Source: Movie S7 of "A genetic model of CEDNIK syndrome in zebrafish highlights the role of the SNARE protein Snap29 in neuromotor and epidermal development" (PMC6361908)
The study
The authors make zebrafish lacking Snap29, a membrane-fusion protein whose loss in humans causes CEDNIK syndrome, and examine several tissues, including nerve and muscle. They also knock down other genes with injected morpholinos (antisense oligos).

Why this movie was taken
It belongs to a twitching assay comparing uninjected embryos with snap29, snap25 and bdnf morphants. According to the file order and caption, this one shows snap25 morphants (3 ng of 5'-UTR snap25a,b morpholino); no label in the frames confirms the treatment. Snap25 is a neuronal relative of Snap29. A population of 26 hpf (hours post fertilization) embryos, still inside their chorions, is filmed in a dish through a stereomicroscope. Single greyscale view, with no fluorescent marker. The methods state that embryos were recorded for 1 minute; the frame interval and scale are not given.

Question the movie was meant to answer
How often does each embryo move spontaneously within its chorion during the recording?

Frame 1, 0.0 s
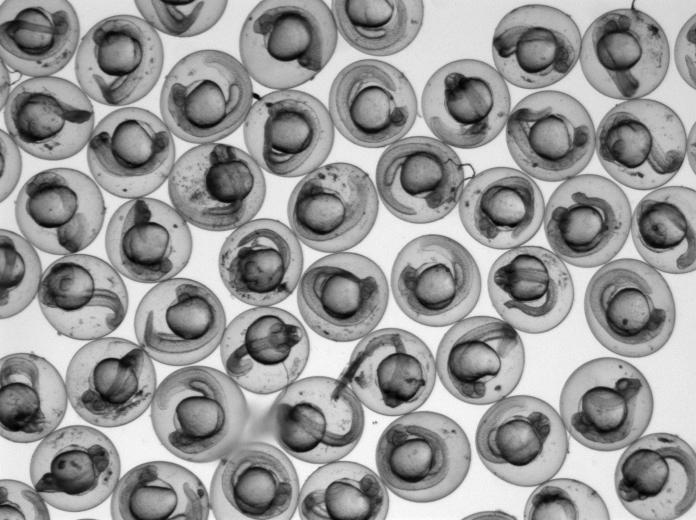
Each embryo is a complete young motor system: brain, spinal cord and segmented trunk muscle, fed by the round yolk and enclosed in a fluid-filled chorion. At about 26 hpf the trunk and tail are long enough to wrap around the yolk, as many do here, with room to flick.

In zebrafish generally, spontaneous coiling starts near 17 hpf, peaks around 20 hpf, and begins to subside near 27 hpf (PMC8492062). Pacemaker-like spinal interneurons and motor neurons, coupled largely by gap junctions, start the rhythm; chemical synapses increasingly shape it. Each contraction still requires acetylcholine release onto muscle, where Snap25 normally pairs with syntaxin and synaptobrevin to fuse vesicles. Reducing Snap25 therefore tests how this release machinery sets movement frequency. Weaker release should quiet the embryos: in another study, snap25 morpholinos that halved the protein strongly reduced twitching at 24 hpf, and overexpression raised it about fivefold (PMC3581580). Losing inhibitory transmission could push the other way, and partial knockdown or maternal protein could soften either effect.

The embryos have distinct heads, yolks and extended tails, so the basic body plan has formed. Several chorions contain dark particles, possibly shed cells or debris, which may mean some embryos are less healthy. Their varied postures partly reflect viewing angle; a single frame cannot separate resting curvature from an active coil.

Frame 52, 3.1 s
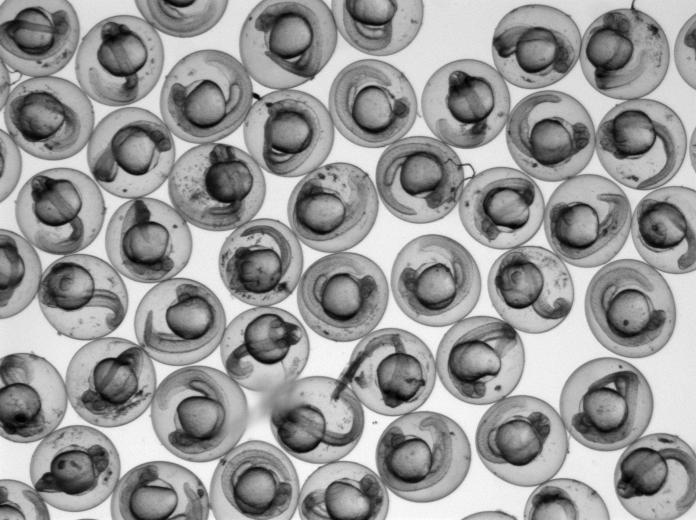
Spinal circuits in about two-fifths of the embryos drive trunk contractions within these three seconds, so release onto muscle still works well enough to move the whole body. One embryo swings its tail out from around the yolk, bends it back by 1.0 s, then settles in a new posture by 1.6 s. Its upper neighbour starts about half a second later and keeps changing tail shape to the end. Several others roll, showing head and yolk from a new side, probably because the trunk pushes against the chorion.

Each embryo moves on its own schedule: about ten are already moving in the opening frames, others start only near 2 or 3 s, and many stay still throughout. That favours independent spinal pacemakers, although the early cluster could share a slight disturbance from the start of filming. The activity rules out general paralysis, but residual Snap25 could sustain it, and only the uninjected embryos can show whether its frequency is altered.

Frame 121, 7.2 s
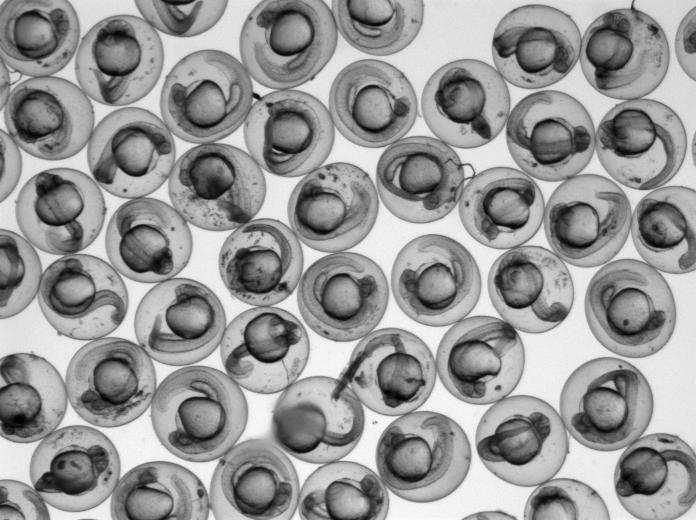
The spinal motor circuits keep firing in separate, brief bouts, and the trunk muscle relaxes after each one. One embryo bends its tail in against the yolk by 5.8 s, is opening it at 6.5 s and has nearly regained its earlier posture at 7.2 s. A neighbour completes a similar coil between 3.1 and 4.4 s. Such quick recovery fits a short burst of motor neuron firing followed by passive recoil, rather than sustained contraction.

Other coils reorient the whole body. One embryo flips between 3.7 and 4.4 s and then stays put; others roll near 5 s, 6.5 s and 7.2 s, probably by pushing against the chorion. The staggered timing strengthens the case for independent pacemakers over a shared disturbance. Several embryos, including one surrounded by dark particles, remain still, perhaps between bouts or less healthy. A blurred object drifting across one embryo's head should not be counted as a twitch.

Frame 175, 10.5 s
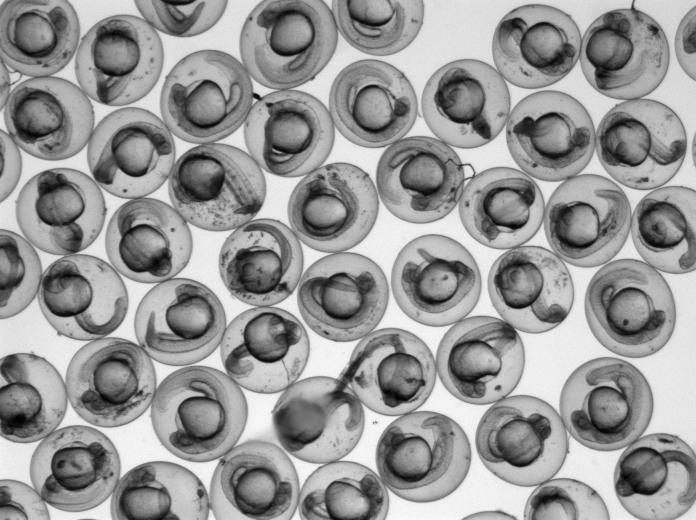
Spinal circuits now differ in how long they drive the muscle. One embryo keeps its tail moving through the whole interval, hooked at 7.2 s, swept around at 7.7 s, across the chorion by 8.8 s, reversed at 9.4 s, tucked at 9.9 s and open again at 10.5 s. A lower-left embryo likewise bends and rolls repeatedly from 8.2 s to the end. Earlier notes stressed brief bouts, but these motor circuits must be re-firing before the embryo settles. In other work, double coils, one to each side, appear near this age and depend on glutamate synapses (PMC8492062); body rolling prevents me from assigning sides here.

Other embryos move more briefly: five start between 7.3 and 7.8 s and three more between 9.0 and 9.4 s, again without tight synchrony. One embryo among dense particles coils at about 8.3 s and reopens by 8.8 s, weakening the idea that debris marks inactive animals. The embryo beneath the blur also moves its tail after 8.6 s. Several central embryos stay still, so activity per embryo is very uneven, possibly reflecting normal pauses or variable knockdown.

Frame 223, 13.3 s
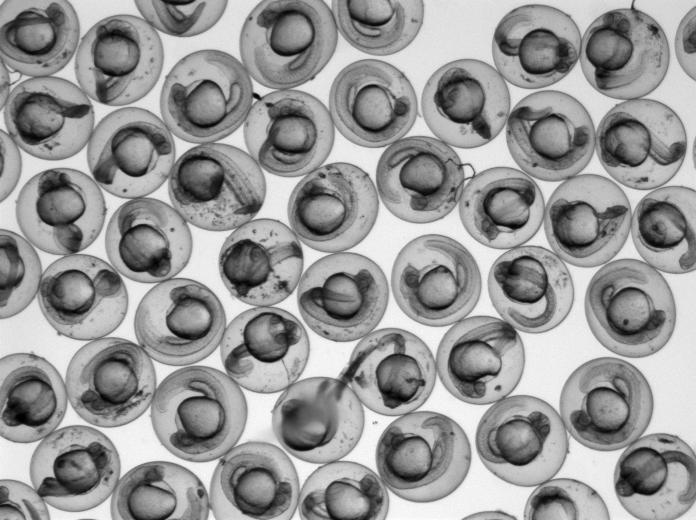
Motor circuits in about twenty embryos drive the trunk, and some re-fire within a second. One right-side embryo coils by 11.1 s, reopens by 11.7 s, coils again at 12.0 s, reopens by 12.5 s and coils a third time at 12.8 s. Its muscle relaxes between three coils spaced about 0.9 s apart, so transmitter release can recover that quickly. In other work, double coils are normal after 24 hpf, whereas three or four in a row follow block of glycine synapses (PMC8492062), so such a train could mean weak inhibition. Another embryo, lying with its tail open at 10.5 s, rolls by 11.6 s, curls the tail in by 11.8 s and then uncurls slowly.

Other embryos wait, then move once: one flips by 11.9 s, a neighbour frees a tail tip bent since 10.5 s by 12.4 s, and another flips only by 13.3 s. Held curvature is therefore often a resting posture. A further embryo, whose tail seems to cross its chorion edge, bends the trunk near its yolk at 10.7 s and again, differently, at 12.0 s, while the tail's far end stays put.

This is busier than the roughly one twitch per minute reported at 24 hpf elsewhere (PMC3581580). Weakened inhibition could explain it, but so could stage, warmth or handling.

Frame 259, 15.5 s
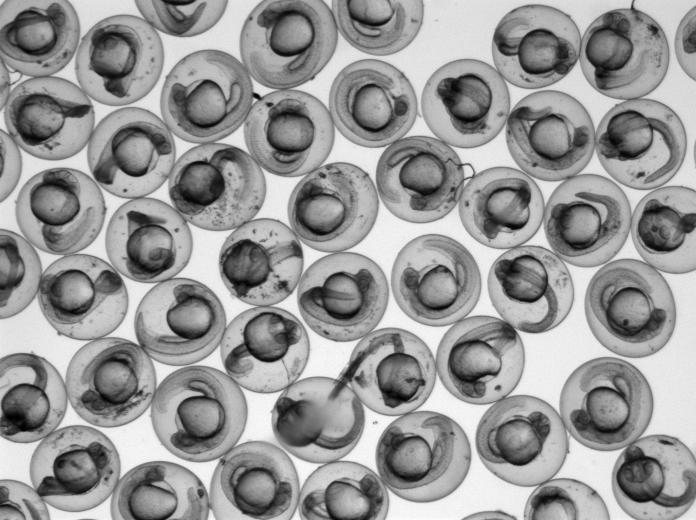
Spinal circuits drive two kinds of contraction: some return the trunk to its resting curve, others leave the body in a new position. One embryo near the right edge swings its tail across the yolk at 14.8 s and is back in its earlier posture by 15.5 s; an upper-central embryo does the same around 15.1 s. Motor neuron firing probably ends quickly and the trunk springs back. In contrast, the embryo among dense particles pulls its extended tail against the yolk at 14.1 s, reopens it on the other side by 14.4 s, then rests there. Its push against the chorion probably rolled the body.

Several motor circuits fire near 13.7 s, and more around 15 s, including two left-side embryos that had been still: one moves by 15.1 s, its neighbour flips by 15.5 s. The later cluster could be chance or a small disturbance, but the active embryos are scattered among still ones, which favours chance. Several central embryos remain quiet, so activity stays uneven.

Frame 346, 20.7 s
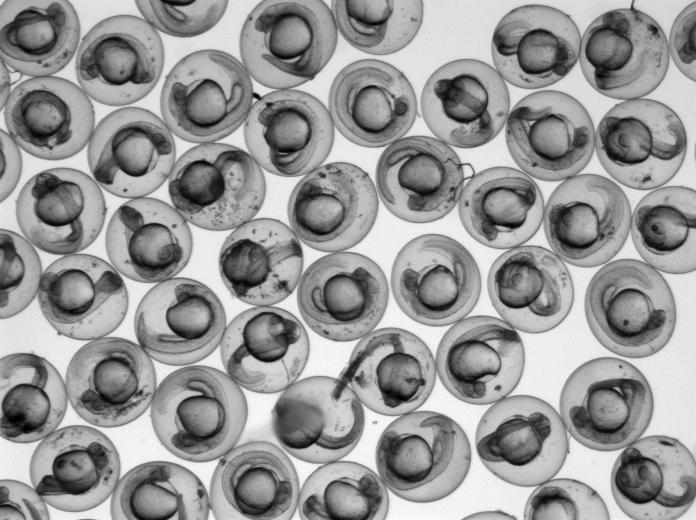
Motor circuits are busiest at the start, when about ten embryos move at once until 17 s; four or five are moving from 17 to 19 s, and about eight again by 20 s. At 16.3 s an upper-left embryo pulls its tail across the yolk and a lower-central one coils; both have reopened by 17.2 s, again fitting a short burst followed by recoil. A lower-right embryo instead flips by 17.2 s and holds its new posture. Near the upper-left edge, one embryo keeps bending and rolling through the whole interval, so its motor neurons must fire repeatedly for about five seconds.

During the lull, the embryo amid heavy debris at lower left bends its tail between 18.5 and 19.9 s, so its motor pathway works. Then several embryos roll, including two near the left edge and others far across the dish. A central embryo whose trunk had lain across its yolk has turned by 20.7 s, so its stillness was a pause rather than paralysis.

The chorions barely shift and active embryos lie among still ones, so these rises and falls fit chance overlap of independent rhythms better than a jolt. Several central embryos and two with dense particles stay quiet.

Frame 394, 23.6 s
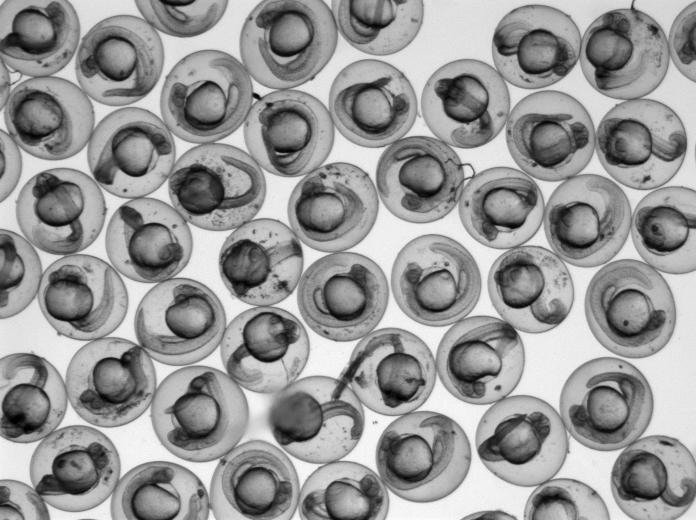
Spinal circuits again produce both isolated bursts and longer bouts. One embryo right of centre pulls its tail over the yolk by 20.9 s, reopens it by 21.5 s, coils again at 21.8 s and lies open by 22.4 s. It therefore makes two coils less than a second apart, with relaxation between them, which fits the paired coils known at this age although I cannot assign sides. An upper-right embryo keeps changing trunk posture from 21.2 s onward, which suggests repeated drive, whereas an upper-left embryo extends its tail by 21.7 s and then rests, ending a bout about six seconds long.

The embryo beneath the blur curls its tail in at 22.6 s and reopens it by 23.1 s. On the left, one embryo with dense particles and another with few both roll by 23.1 s, and two more coil at 23.6 s. Animals lying between them stay still, so a shared jolt remains unlikely. Those four had been quiet since 20.7 s, so their motor pathways were pausing, not blocked. Another particle-surrounded embryo still does not move.

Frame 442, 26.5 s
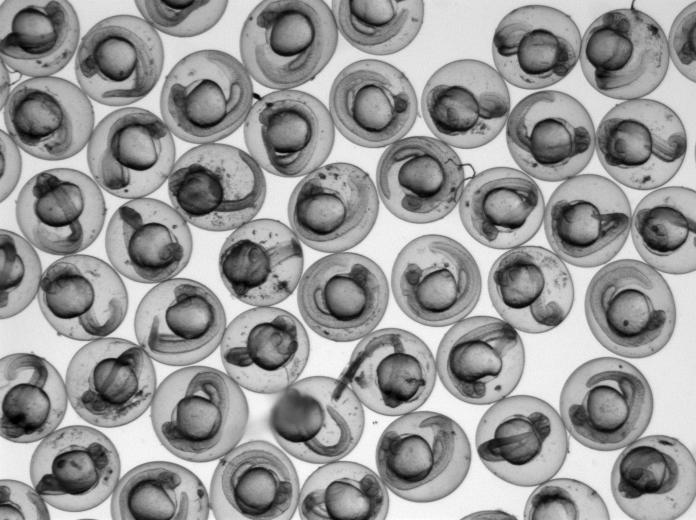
Motor circuits in many embryos fire in this interval, and several fire more than once. On the left, one embryo rolls and swings its tail by 24.1 s, holds that pose to 25.0 s, then rolls back close to its earlier orientation by 25.5 s. The pause followed by a second movement suggests two separate bursts, although sides still cannot be assigned. The lower-right embryo changes posture in nearly every view and is tightly coiled at 26.5 s, which fits sustained or repeated drive.

Other embryos act briefly. One tucks its tail under the yolk at 24.1 s, is reopening it by 24.6 s and then rests with the tip bent. The embryo beneath the blur pulls its tail against the yolk only at 26.0 s and reopens it by 26.5 s. A left-side embryo unbends its tail gradually until 24.6 s, probably passive recoil from its coil at 23.6 s. Between these active animals, several embryos keep their posture, including the particle-surrounded one already noted as still, so independent timing persists.

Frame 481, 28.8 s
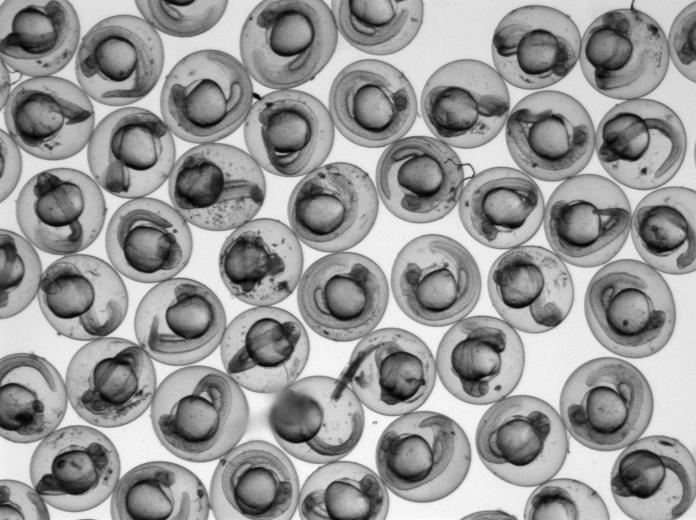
Spinal motor circuits in about twenty embryos are active in this interval, and the trunk's response ranges from a single twitch to drive lasting about two seconds. A lower-left embryo pulls its tail in by 26.9 s and is back in its earlier curve by 27.3 s, which fits one short burst followed by recoil. The embryo at the far lower-left edge starts moving by 27.3 s, coils by 28.0 s, swings its tail out by 28.5 s and is still moving at 28.8 s, so its motor neurons probably fire repeatedly. A right-side embryo likewise rolls away and regains nearly its original orientation only at 28.8 s. The lower-right embryo uncoils by 26.9 s and then mostly rests.

Two particle-surrounded embryos also act: one coils at 28.5 s and reopens by 28.8 s, the other pulls its tail in only at 28.8 s. Their neuromuscular pathway therefore works, whatever the debris means. The embryo whose tail seems to cross its chorion edge bends its trunk by 28.8 s without shifting the tail's far end, as it did near 10.7 s. Another, amid heavy debris at lower left, stays still. Onsets remain staggered, including among neighbours.

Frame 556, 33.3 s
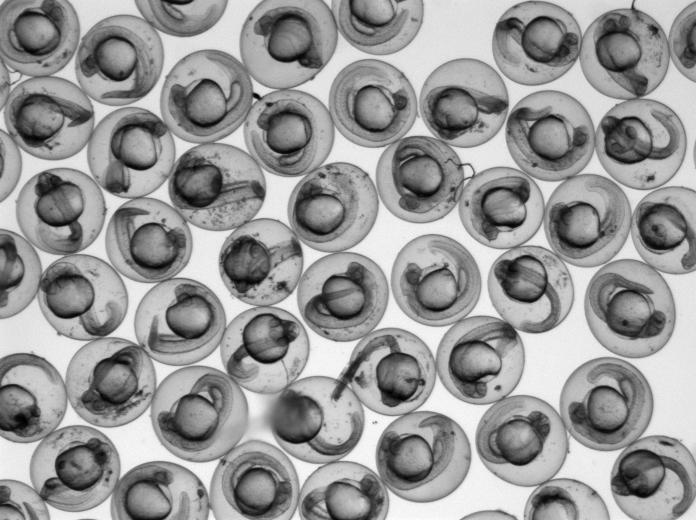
Motor circuits in about twenty embryos are active in this interval, and about sixteen start a new bout. On the right side, three neighbours act in turn: one rolls and hooks its tail by 30.3 s, the next swings a tail folded since 28.8 s outward at 31.1 s, and the third sweeps its tail out at 31.8 s and has it tucked again by 33.3 s. At this age zebrafish generally respond to touch, so movement passed between adjoining chorions might trigger such a sequence. However, other adjoining embryos stay still, so independent pacemakers remain the simpler reading.

The first two then hold their new postures, consistent with one burst and a roll rather than renewed drive, whereas a lower-left embryo keeps moving from 31.6 s to the end. The particle-surrounded embryo that tucked its tail at 28.8 s has reopened it by 29.5 s, completing a coil. Two right-edge embryos, still until about 32.6 s, have coiled by 33.3 s, again showing pauses rather than paralysis. The embryo amid heavy debris at lower left remains quiet, and the one with the tail across its chorion edge settles by 29.8 s.

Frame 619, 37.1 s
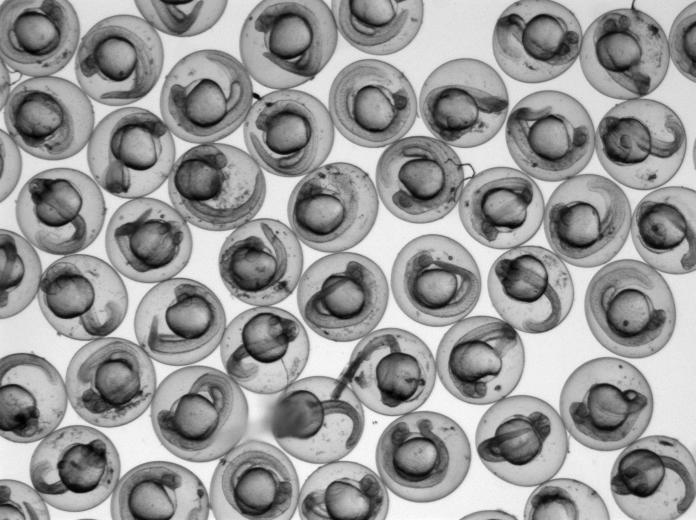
Spinal circuits again drive scattered bouts, and animals that had been resting rejoin. The embryo amid heavy debris at lower left, at rest since about 24 s, changes trunk posture again by 37.1 s, so its long stillness was a pause between bouts rather than a block. Two other particle-surrounded embryos hold an extended tail to about 34.5 s and then act almost together. One sweeps its tail along the chorion by 35.9 s and keeps it there; the other coils by 35.9 s and reopens by 36.5 s.

One lower-right embryo coils at 34.6 s, lies open at 35.9 and 36.5 s, and coils again at 37.1 s, so transmitter release supports a second bout after relaxation. A central embryo instead keeps bending and rolling from 34.3 to 37.1 s, which suggests repeated firing.

The embryo beneath the blur rolls once by 34.6 s and then mostly rests. Its neighbour, whose stiffly extended tail seems to cross the chorion edge, stays still; its trunk bends earlier in the movie show that it is resting rather than paralysed, though the tail may be mechanically restrained.

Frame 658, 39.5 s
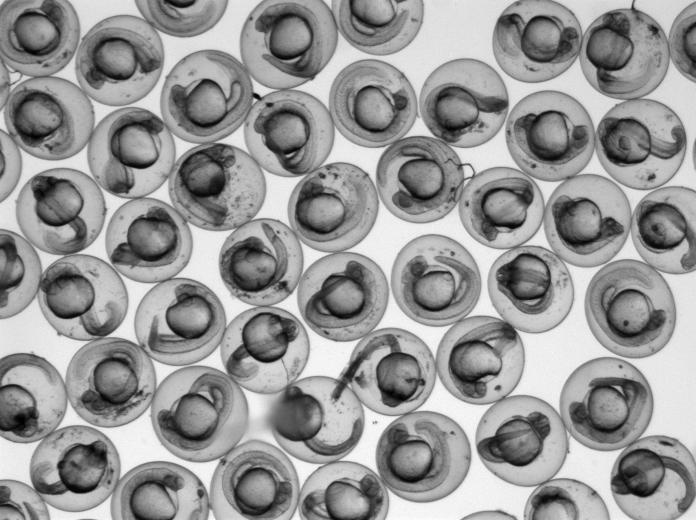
Spinal circuits again drive everything from one short twitch to repeated firing, and three animals close together on the left show the range. One embryo changes trunk posture in almost every view, coiling, rolling and ending with its tail on the other side of the yolk, so its motor neurons probably fire several times. Its upper neighbour shifts its tail only at 38.7 s and has its old posture back by 39.0 s, fitting a single burst and recoil. The particle-surrounded embryo that had kept its tail along the chorion since 35.9 s holds it until 38.7 s, then swings it inward. The tail is blurred at 39.0 s, caught in mid-contraction, which shows how fast the trunk muscle still shortens.

The embryo beneath the blur coils at 37.5 s and reopens by 37.9 s. A right-side embryo folds its extended tail by 38.5 s, lets it loosen by 39.0 s and tightens it again by 39.4 s, so its motor neurons probably re-fire before the trunk has fully recoiled. The embryo with the stiff tail across the chorion edge remains still.

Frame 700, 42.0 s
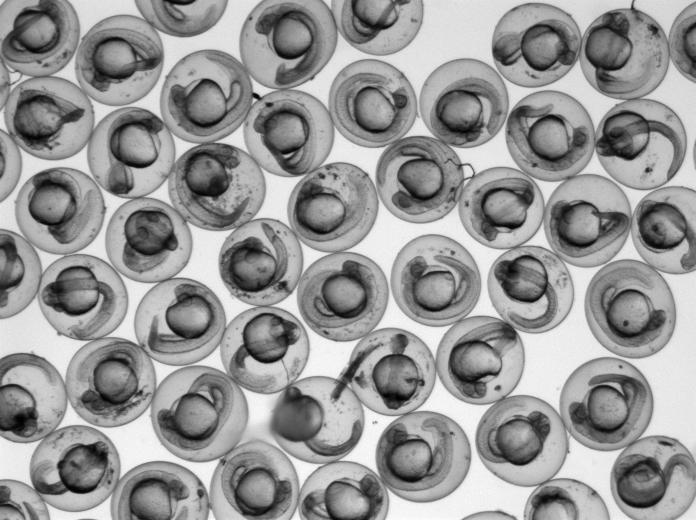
Spinal circuits drive both sustained and single bouts, and the embryo with the restrained-looking tail moves again. The animal whose stiff tail seems to cross the chorion edge bends its trunk where it leaves the yolk, rolling head and yolk by 40.7 s and holding near that pose to 42.0 s, while the tail's far end stays in place. Its motor pathway can therefore move the body, as in its earlier bends near 11 and 29 s, which favours a trapped tail over paralysis, unless that dark end is overlying debris.

On the left, one embryo begins rolling at 40.7 s and keeps turning to 42.0 s, and its neighbour flips and turns over the same period, so their motor neurons probably fire repeatedly. A third animal beside them rests until 41.6 s, then flips by 42.0 s. The particle-surrounded embryo reopens its tail by 39.9 s, completing the coil begun earlier, and then rests.

A right-side embryo hooks its tail by 39.4 s, relaxes by 40.0 s and hooks again by 40.4 s, suggesting two bouts under a second apart. Quiet animals among these still favour independent timing.

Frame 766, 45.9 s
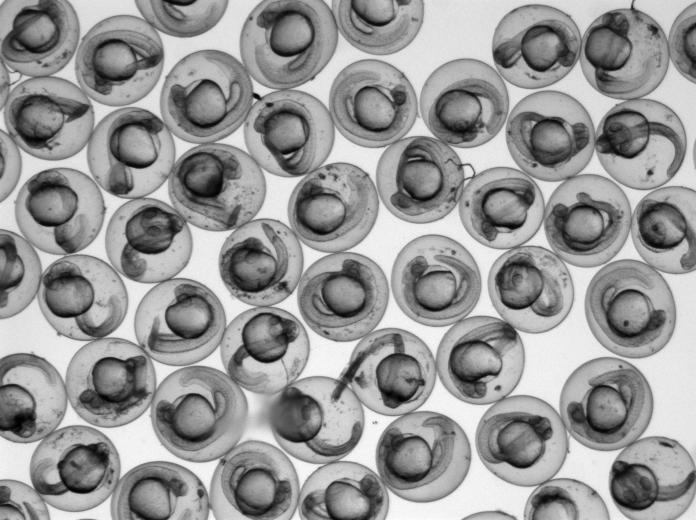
Spinal circuits drive single twitches alongside drive lasting nearly two seconds, as three left-side embryos show. One lashes its tail at 42.6 and 43.3 s, blurred by speed, coils at 44.0 s and lies open with its head turned by 44.6 s, so its motor neurons probably fire several times. Its neighbour pulls in a bent tail at 42.6 s and has the same posture back by 44.0 s, fitting one burst and passive recoil. A third rests until 43.3 s, coils at 44.0 s and reopens by 44.6 s.

The embryo with debris below it waits until 45.3 s, then flips and holds the new pose, again a pause rather than a block. Two right-side embryos also move late, one by 45.3 s and another only at 45.9 s, so onsets remain staggered.

The trunk of the embryo with the trapped-looking tail now appears continuous with the dark segment crossing the chorion edge, making overlying debris less likely.

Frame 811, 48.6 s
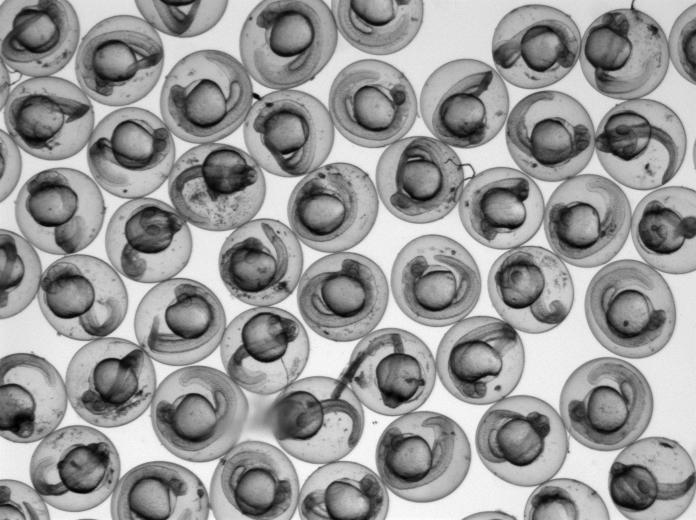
Spinal circuits again drive anything from a single bout to repeated firing, and neighbouring animals show both. The particle-surrounded embryo at upper left flips by 46.4 s, opens its tail along the chorion by 47.3 s, coils at 47.7 s and has reopened by 48.2 s. Its muscle therefore relaxes between two bouts about a second apart, showing that transmitter release still supports rapid reuse. Its left neighbour rests until 46.8 s, then flips by 47.7 s and largely settles. Its right neighbour rolls away and returns almost to its earlier posture, whereas three animals just below stay still, favouring independent timing.

The upper-right embryo with the long extended tail rolls at 46.8 s, tucks its tail at 47.7 s and nearly regains its starting posture by 48.6 s, probably through several bursts. The embryo beneath the blur coils at 47.7 s and reopens with its tail on the other side, while a right-edge animal turns only at 48.6 s.

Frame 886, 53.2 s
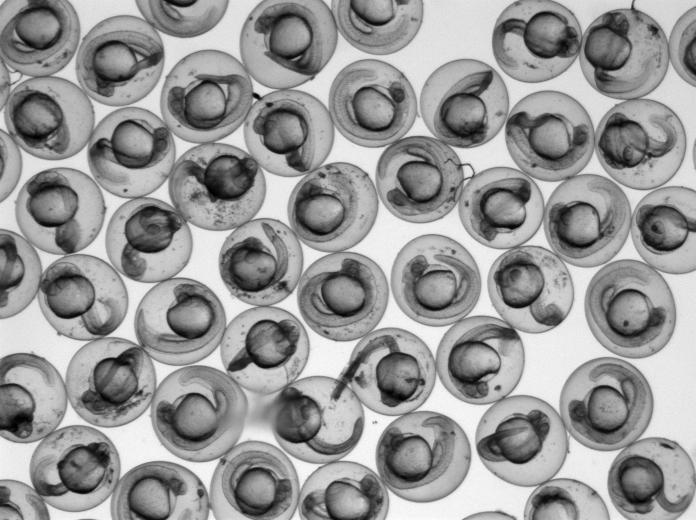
Spinal circuits continue to drive both prolonged activity and single coils. The upper-right embryo with the long tail hooks it by 50.2 s, reopens it by 50.9 s, rolls by 51.7 s and swings the tail to the other side by 52.4 s, still bending at 53.2 s. Its motor neurons probably fire in several bursts. Near the right edge, another embryo folds its tail over the yolk at 49.4 s, reopens it by 50.9 s, folds it again at 52.4 s and recovers by 53.2 s: two bouts separated by relaxation.

A lower-right embryo coils by 51.7 s and regains its earlier posture by 53.2 s. Other embryos wait: one upper-left animal folds its tail only near 53 s, while several left-side animals stay still, so timing remains independent.

The embryo beneath the blur coils at 50.9 s and reopens with its tail on the other side, exposing the free end of its neighbour's dark segment. That neighbour then bends its trunk sharply at 51.1 s and has its old posture back by 52.4 s, while the segment stays fixed and joined to the trunk. The segment is therefore very probably its tail, protruding across the chorion edge and holding the body so that it springs back.

